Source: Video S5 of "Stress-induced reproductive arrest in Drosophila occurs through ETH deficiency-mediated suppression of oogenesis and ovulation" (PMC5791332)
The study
The authors ask how heat and nutrient stress affect egg production, and what the peptide hormone ETH and the transmitter octopamine (OA) do in the female reproductive tract. They use genetic manipulation, hormone injection, egg counts and calcium imaging of dissected tissue.

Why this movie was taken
It belongs to a set testing oviduct epithelium with OA or ETH. A dissected oviduct carries a GCaMP calcium sensor driven by OAMB-Gal4, used as an oviduct epithelium driver (caption: GCaMP6S; the related figure legend says GCaMP5). GCaMP brightens when calcium rises; intensity is shown in false colour, apparently blue low to red high (no key given). Single panel. 50 µM OA is added to the bath during the recording, marked by an orange arrow. Widefield camera, 40X water objective; methods give 4 images per second and about 172 by 130 µm field. Playback 8X; no clock or scale bar visible in the two frames seen.

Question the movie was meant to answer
Does calcium signal in the oviduct epithelium change after OA is added, and if so where, when and for how long?

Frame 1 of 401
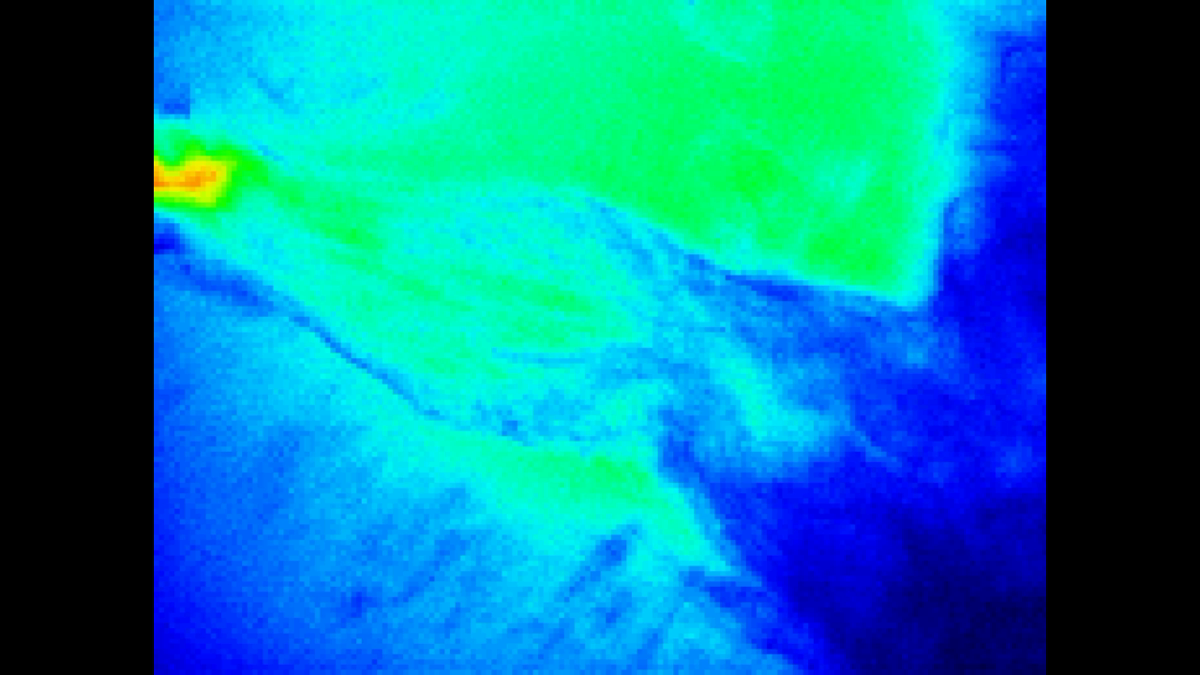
The oviduct epithelium, the secretory lining of the tube that carries eggs from the ovaries to the uterus, is at its pre-octopamine baseline here, with no addition arrow yet. In the intact fly, muscle surrounds this lining, and octopaminergic neurons reach the tract from the abdominal ganglion. Earlier work showed that octopamine acts on epithelial OAMB, a receptor that can release stored calcium through Gq, phospholipase C and IP3, and that OAMB signalling here is needed for ovulation. The lining probably answers with secretion or with signals that help the muscle relax. Bath octopamine replaces the nerve's signal, so the test is whether these cells can respond.

GCaMP signal at rest is moderate and uneven: broad sheets of tissue glow at mid-level, fine streaks suggest folds in the wall, and one small spot at the narrowed end is much brighter. That spot could be cells with high resting calcium, but stronger sensor expression or overlapping tissue would look the same in widefield. The individual cells and exact oviduct segments cannot be identified with confidence, and some of the glow may come from attached tissue. A single frame cannot show activity; a response would have to appear as a rise above this pattern.

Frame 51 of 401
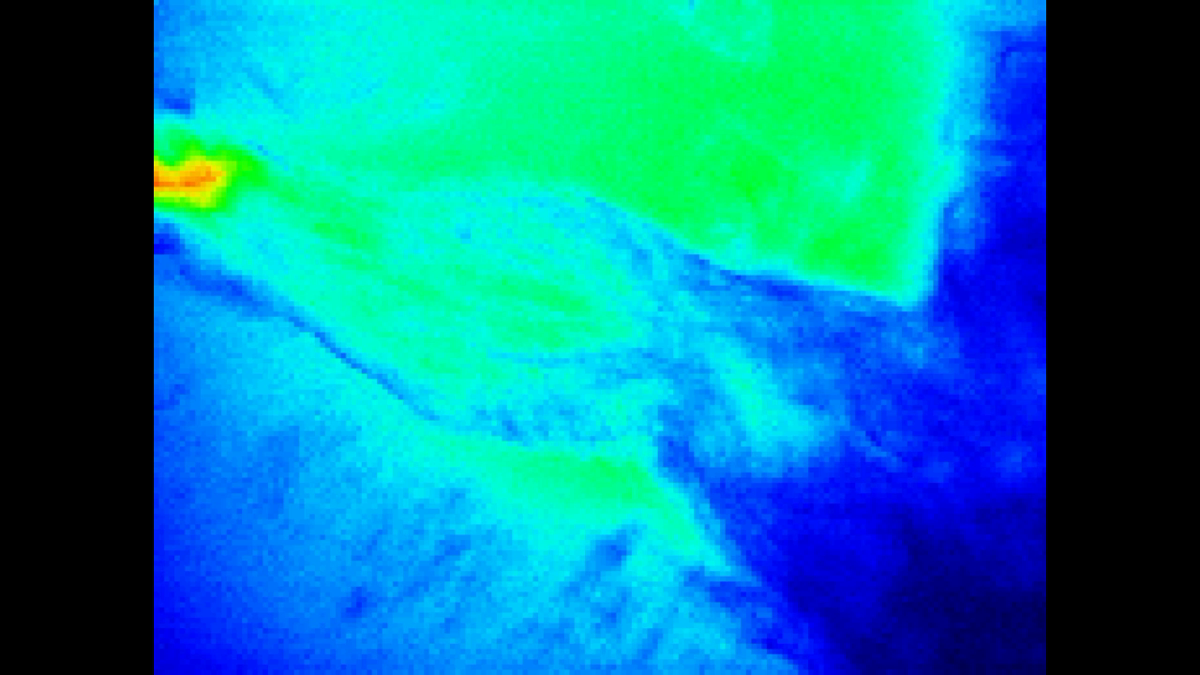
The oviduct epithelium stays at rest through this interval: GCaMP signal holds its uneven pattern with no sustained rise, no wave crossing the sheet and no cells flashing on their own. No addition arrow has appeared, so this still reads as the pre-octopamine baseline. At 4 images per second it would span about 12 seconds, if every acquired image was kept.

The quiet suggests that calcium release and removal are roughly balanced in these cells without octopamine, although small or brief events could be lost in widefield blur. The very bright spot at the narrowed end also persists almost unchanged, which argues against a brief calcium transient there, but still fits either high resting calcium or dense sensor and overlapping tissue. The folds barely shift, so the surrounding muscle is making no obvious contraction. This steadiness makes a later rise easier to separate from movement or spontaneous activity.

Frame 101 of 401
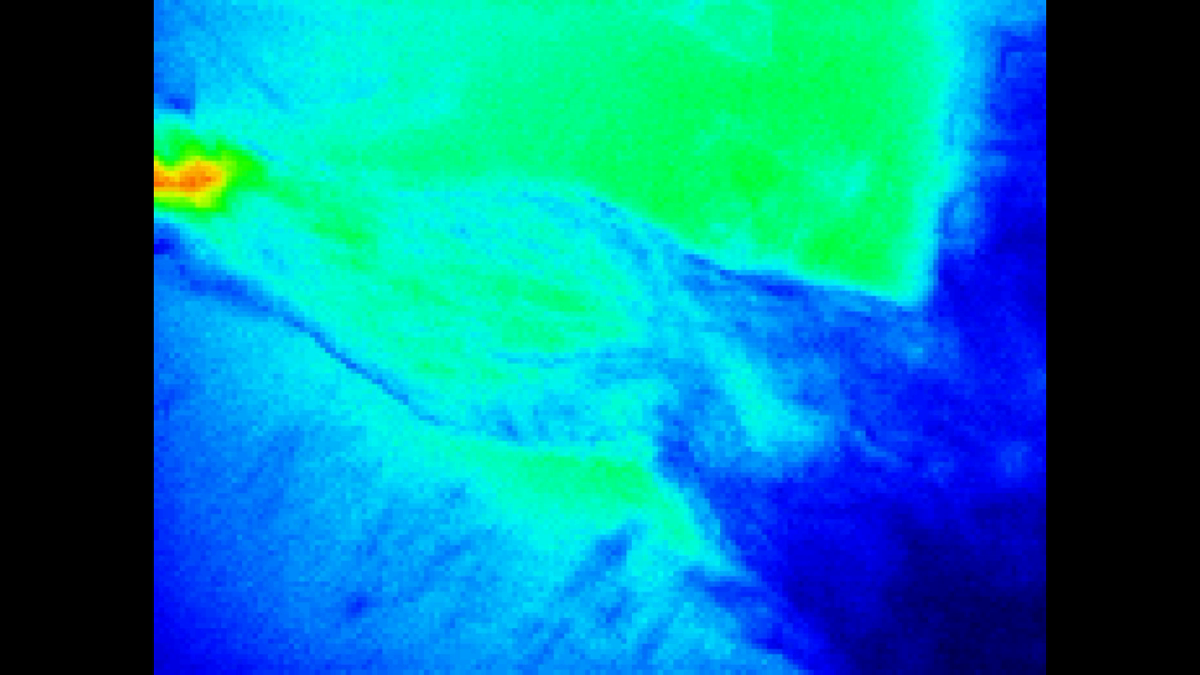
The oviduct epithelium is still at rest: GCaMP signal in the folded wall and broad sheet keeps the same uneven pattern, with no spreading wave or flashing cells. No addition arrow has appeared, so the tissue has now held this baseline for about 25 seconds in total, if every acquired image was kept. That weakens the idea that these cells have strong, frequent calcium oscillations of their own, though slower rhythms could still be missed.

The very bright spot at the narrowed end is the exception: it has been brightening very slowly since the start and its brightest core is spreading. That could be a slow rise in calcium in those cells, but the tissue is also drifting by about half a micrometre, away from the narrow arm, so a thick clump easing into focus would look the same. The fold beside the broad sheet is slightly displaced by this drift, without a matching rise in the surrounding epithelium, and the wall shows no clear contraction. The steady signal elsewhere gives no sign of marked bleaching, so a later rise or fall should be easier to attribute to the cells.

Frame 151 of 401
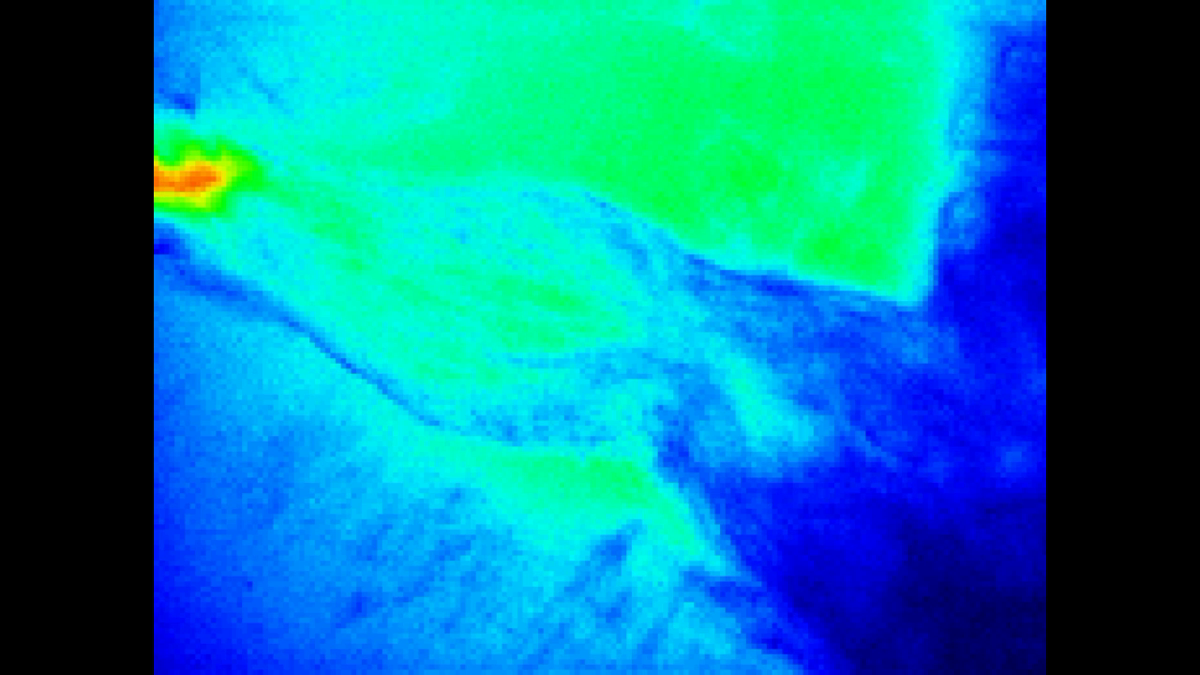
The oviduct epithelium remains at its resting calcium level: GCaMP signal holds in the broad sheet and the folded wall, with no rise that outlasts ordinary flicker. Only the very bright spot at the narrowed end keeps creeping upward, smoothly and without a flash, as it has since the start. No addition arrow has appeared, so the baseline now covers about 37 seconds, if every acquired image was kept.

The small displacement of the fold noted earlier has not grown into a contraction, which fits passive settling or a focus change better than the start of muscle activity; the same settling may be bringing the bright spot into focus. In the rest of the wall, calcium pumps and exchangers are probably matching whatever slow leak enters the cytosol, so the level holds. Without octopamine in the bath, OAMB should have little to activate it, and the quiet agrees with that. It cannot yet show whether the receptor and its calcium stores still work after dissection; only the response to added octopamine can test this.

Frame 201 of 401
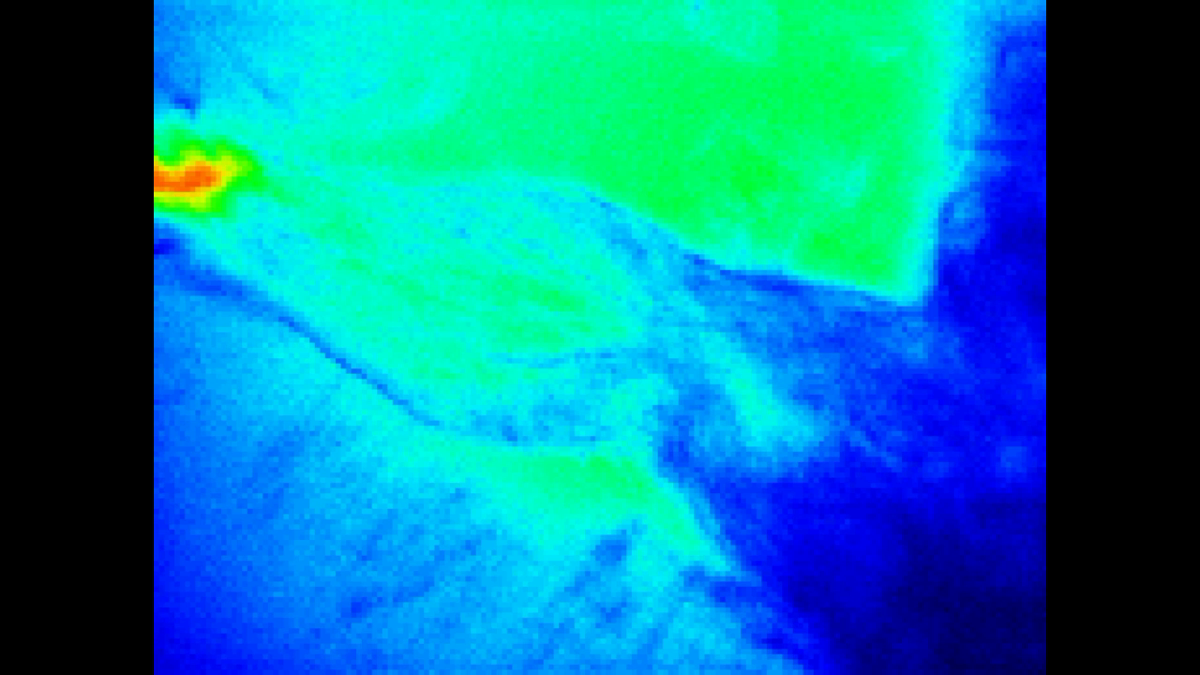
The oviduct epithelium stays at its resting calcium level through this interval. GCaMP signal in the broad sheet and the folded wall changes no more than ordinary flicker, and the wall does not contract. The very bright spot continues its slow climb, now clearly brighter than at the start, with no burst or spread into the neighbouring wall. No addition arrow is visible, so the baseline probably now covers about 50 seconds, half the movie, if every acquired image was kept.

The long quiet also bears on the tissue's own nerve supply. Octopaminergic endings probably remain on the dissected tract, but if they are leaking transmitter, it is not enough to cause a visible calcium rise in most of these cells. Quiet is not a fixed property of this tissue: in the companion recording made with the same driver, patches of oviduct wall brighten and fade on their own before ETH is added. Spontaneous calcium activity is therefore possible in such cells, and only a rise much broader than those patches, closely following octopamine addition, could be set apart from it. Disturbance from the addition itself would still need to be excluded.

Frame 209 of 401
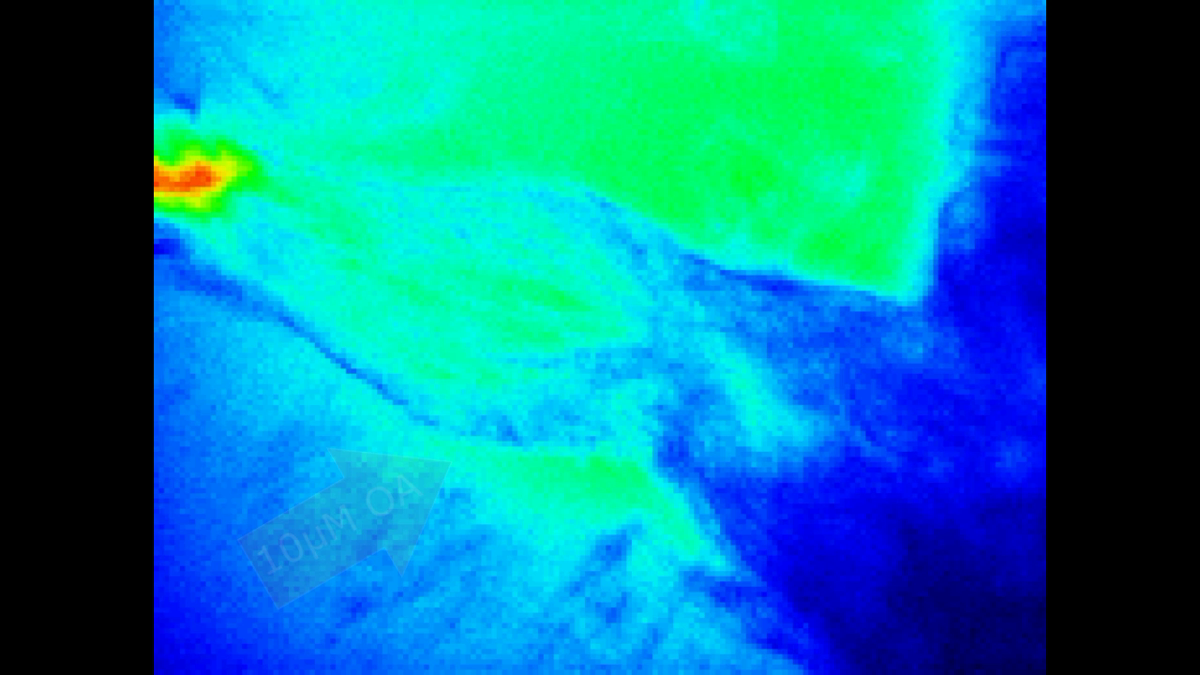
The oviduct epithelium now reaches its octopamine challenge but has not yet responded: the addition arrow fades in over the last few frames, while GCaMP signal in the sheets, folds and very bright spot stays at its resting level. The slight dimming under the arrow comes from the overlay, not from falling calcium. The wall also holds its position, so there is no visible contraction or mechanical jolt from the addition so far.

Less than a second of recording has passed since the arrow first appeared, if every image was kept, so this silence says little about whether the receptors work. Octopamine must mix through the bath and probably cross muscle and basement membrane before it binds OAMB, and Gq signalling then needs time to make IP3 and open the calcium stores. The arrow reads 10 µM, whereas the background gives 50 µM, so the dose behind any later response is uncertain.

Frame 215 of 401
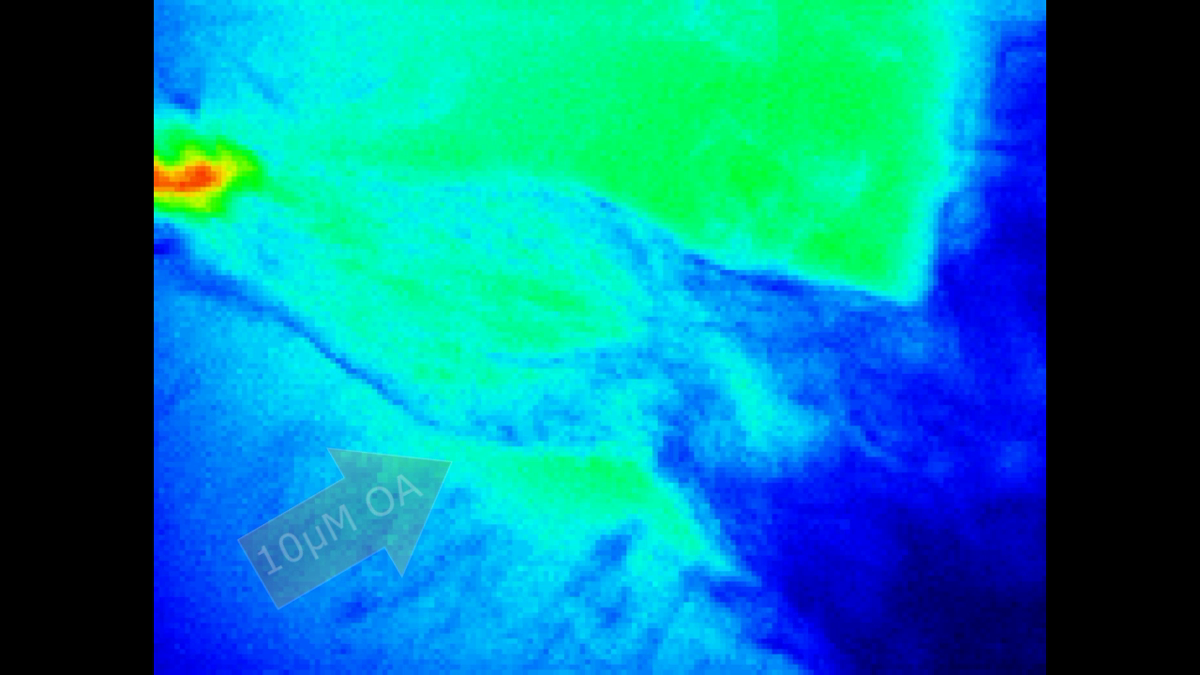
The oviduct epithelium still shows no calcium response to octopamine: GCaMP signal in the broad sheet, the folds and the very bright spot stays within its resting flicker, and no front of rising signal enters from any edge. The only clear change is the addition label growing more opaque, which tints the tissue beneath it. The wall also stays put, so the addition has caused no visible jolt or contraction so far.

This adds about 1.5 seconds if every image was kept, still too short to call the cells unresponsive. Octopamine probably has yet to reach enough OAMB receptors, or Gq signalling has not yet made enough IP3 to open the calcium stores. The fade-in is an editing effect, so it may not mark the exact moment of delivery. The drug and any mechanical disturbance that comes with it may both still lie ahead, so this stillness cannot yet rule out a handling artefact.

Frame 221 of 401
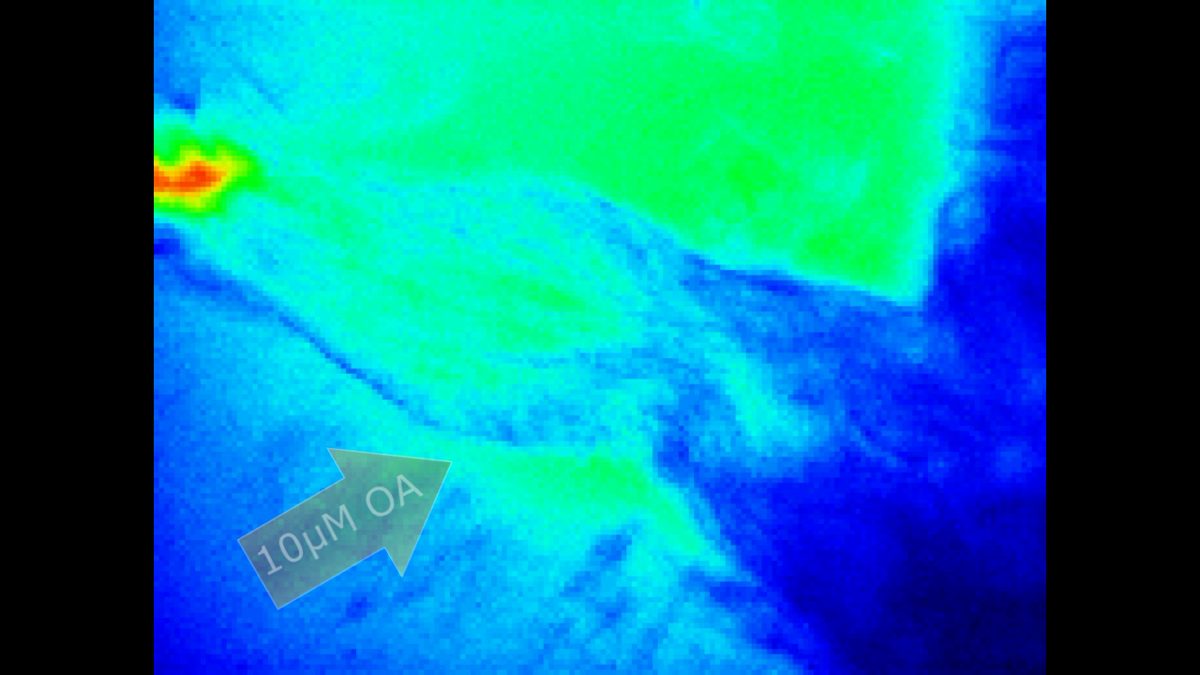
The oviduct epithelium is still at its resting calcium level, now roughly 3 to 4 seconds after the addition label first appeared, if every image was kept. GCaMP signal in the broad sheet, the folded wall and the very bright spot varies only within flicker, and no patch of cells brightens first.

In the last images the folds, the sheet and the background all begin to shift together, by about 0.2 to 0.3 µm, after many seconds of near stillness. Muscle would move the wall against its surroundings, so a common shift points to the bath or stage being disturbed, probably as octopamine is actually delivered. If so, the drug is only now arriving, and the earlier silence says nothing about OAMB signalling. In other cells, Gq-coupled receptors commonly raise calcium within seconds of binding their ligand, so a response should follow soon if the receptors and stores survived dissection.

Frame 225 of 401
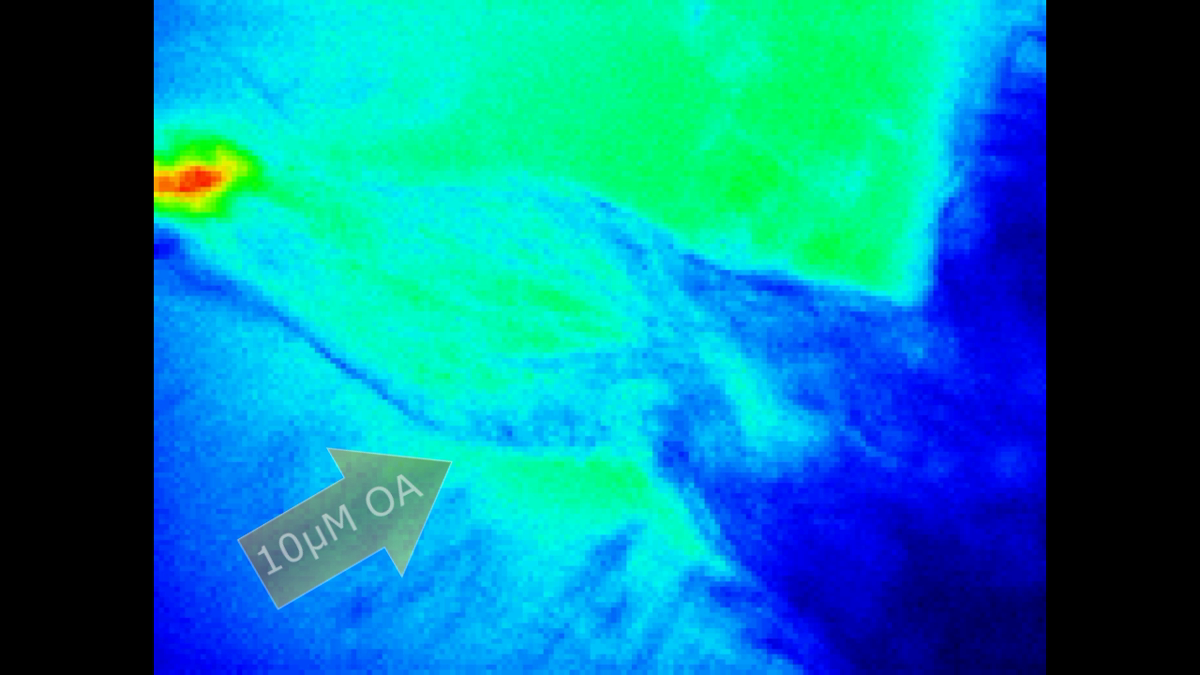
The oviduct epithelium still shows no calcium rise during this further second of recording, if every image was kept: GCaMP signal stays at its resting level in the folded wall and the very bright spot, and no cells brighten ahead of the rest. The common shift that began just before grows to about 0.3 to 0.4 µm and carries the wall, the broad sheet and the background streaks alike. In the last image the sheet's signal also dips by a small amount, and its far edge softens, as expected if the preparation briefly moves through focus.

Because the background moves too, this is better explained by a disturbance of the bath or stage than by early muscle activity. It probably marks octopamine entering the bath. The disturbance alone has not raised calcium in the second or so since it began, which makes a purely mechanical trigger less likely for any later response, though a vehicle addition would be needed to exclude one.

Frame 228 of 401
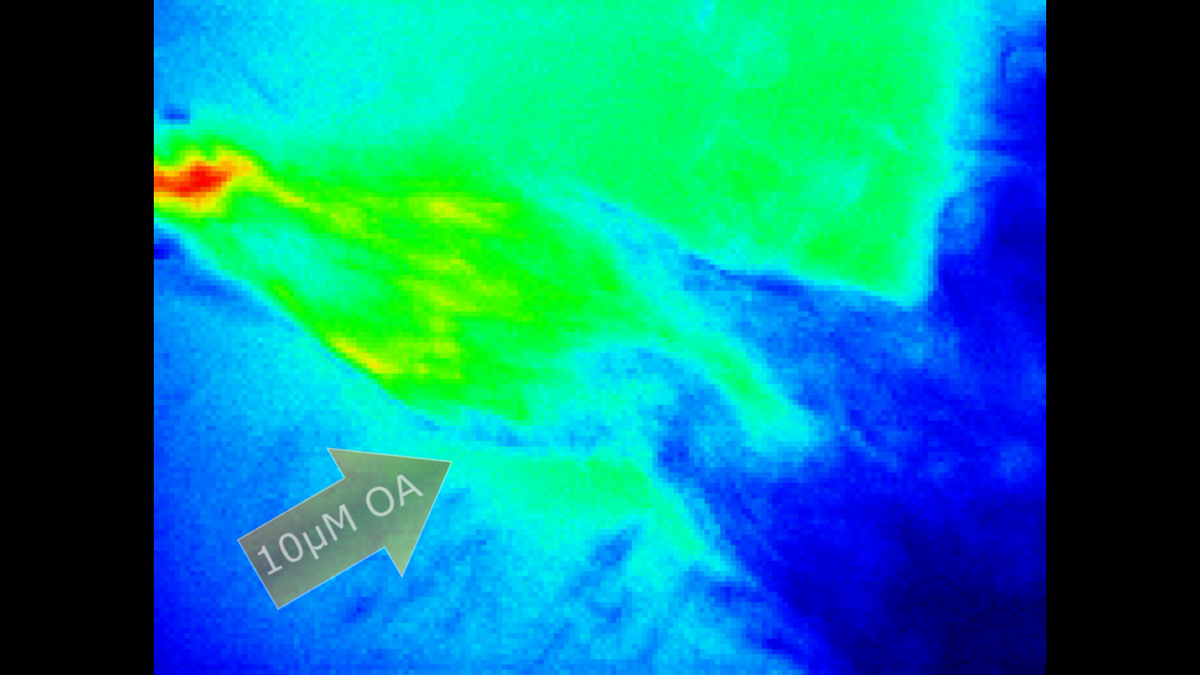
The folded oviduct wall now raises its cytosolic calcium, the first response after octopamine addition, about 5 seconds after the label appeared and under 2 seconds after the field was disturbed, if every image was kept. GCaMP signal climbs first in streaks through the middle of this segment and near the edge that adjoins the broad sheet, over about a quarter of the segment. One image later about four fifths of it has risen, now including the free edge, and the signal reaches the narrow arm beyond.

OAMB acting through Gq and IP3 probably opens calcium stores here. The rise covers the 30 µm or so from the middle to the free edge in about a quarter to half a second, roughly 100 times faster than the IP3-receptor waves that cross fly wing discs at below 1 µm per second (PMC4980486). Octopamine may therefore be triggering many cells almost together, although electrical spread or a contribution from muscle remains possible. The outline barely moves, so displacement cannot explain the rise. The broad sheet stays at baseline; reading it as epithelium now looks doubtful, and it may be attached tissue with background glow, or unresponsive cells.

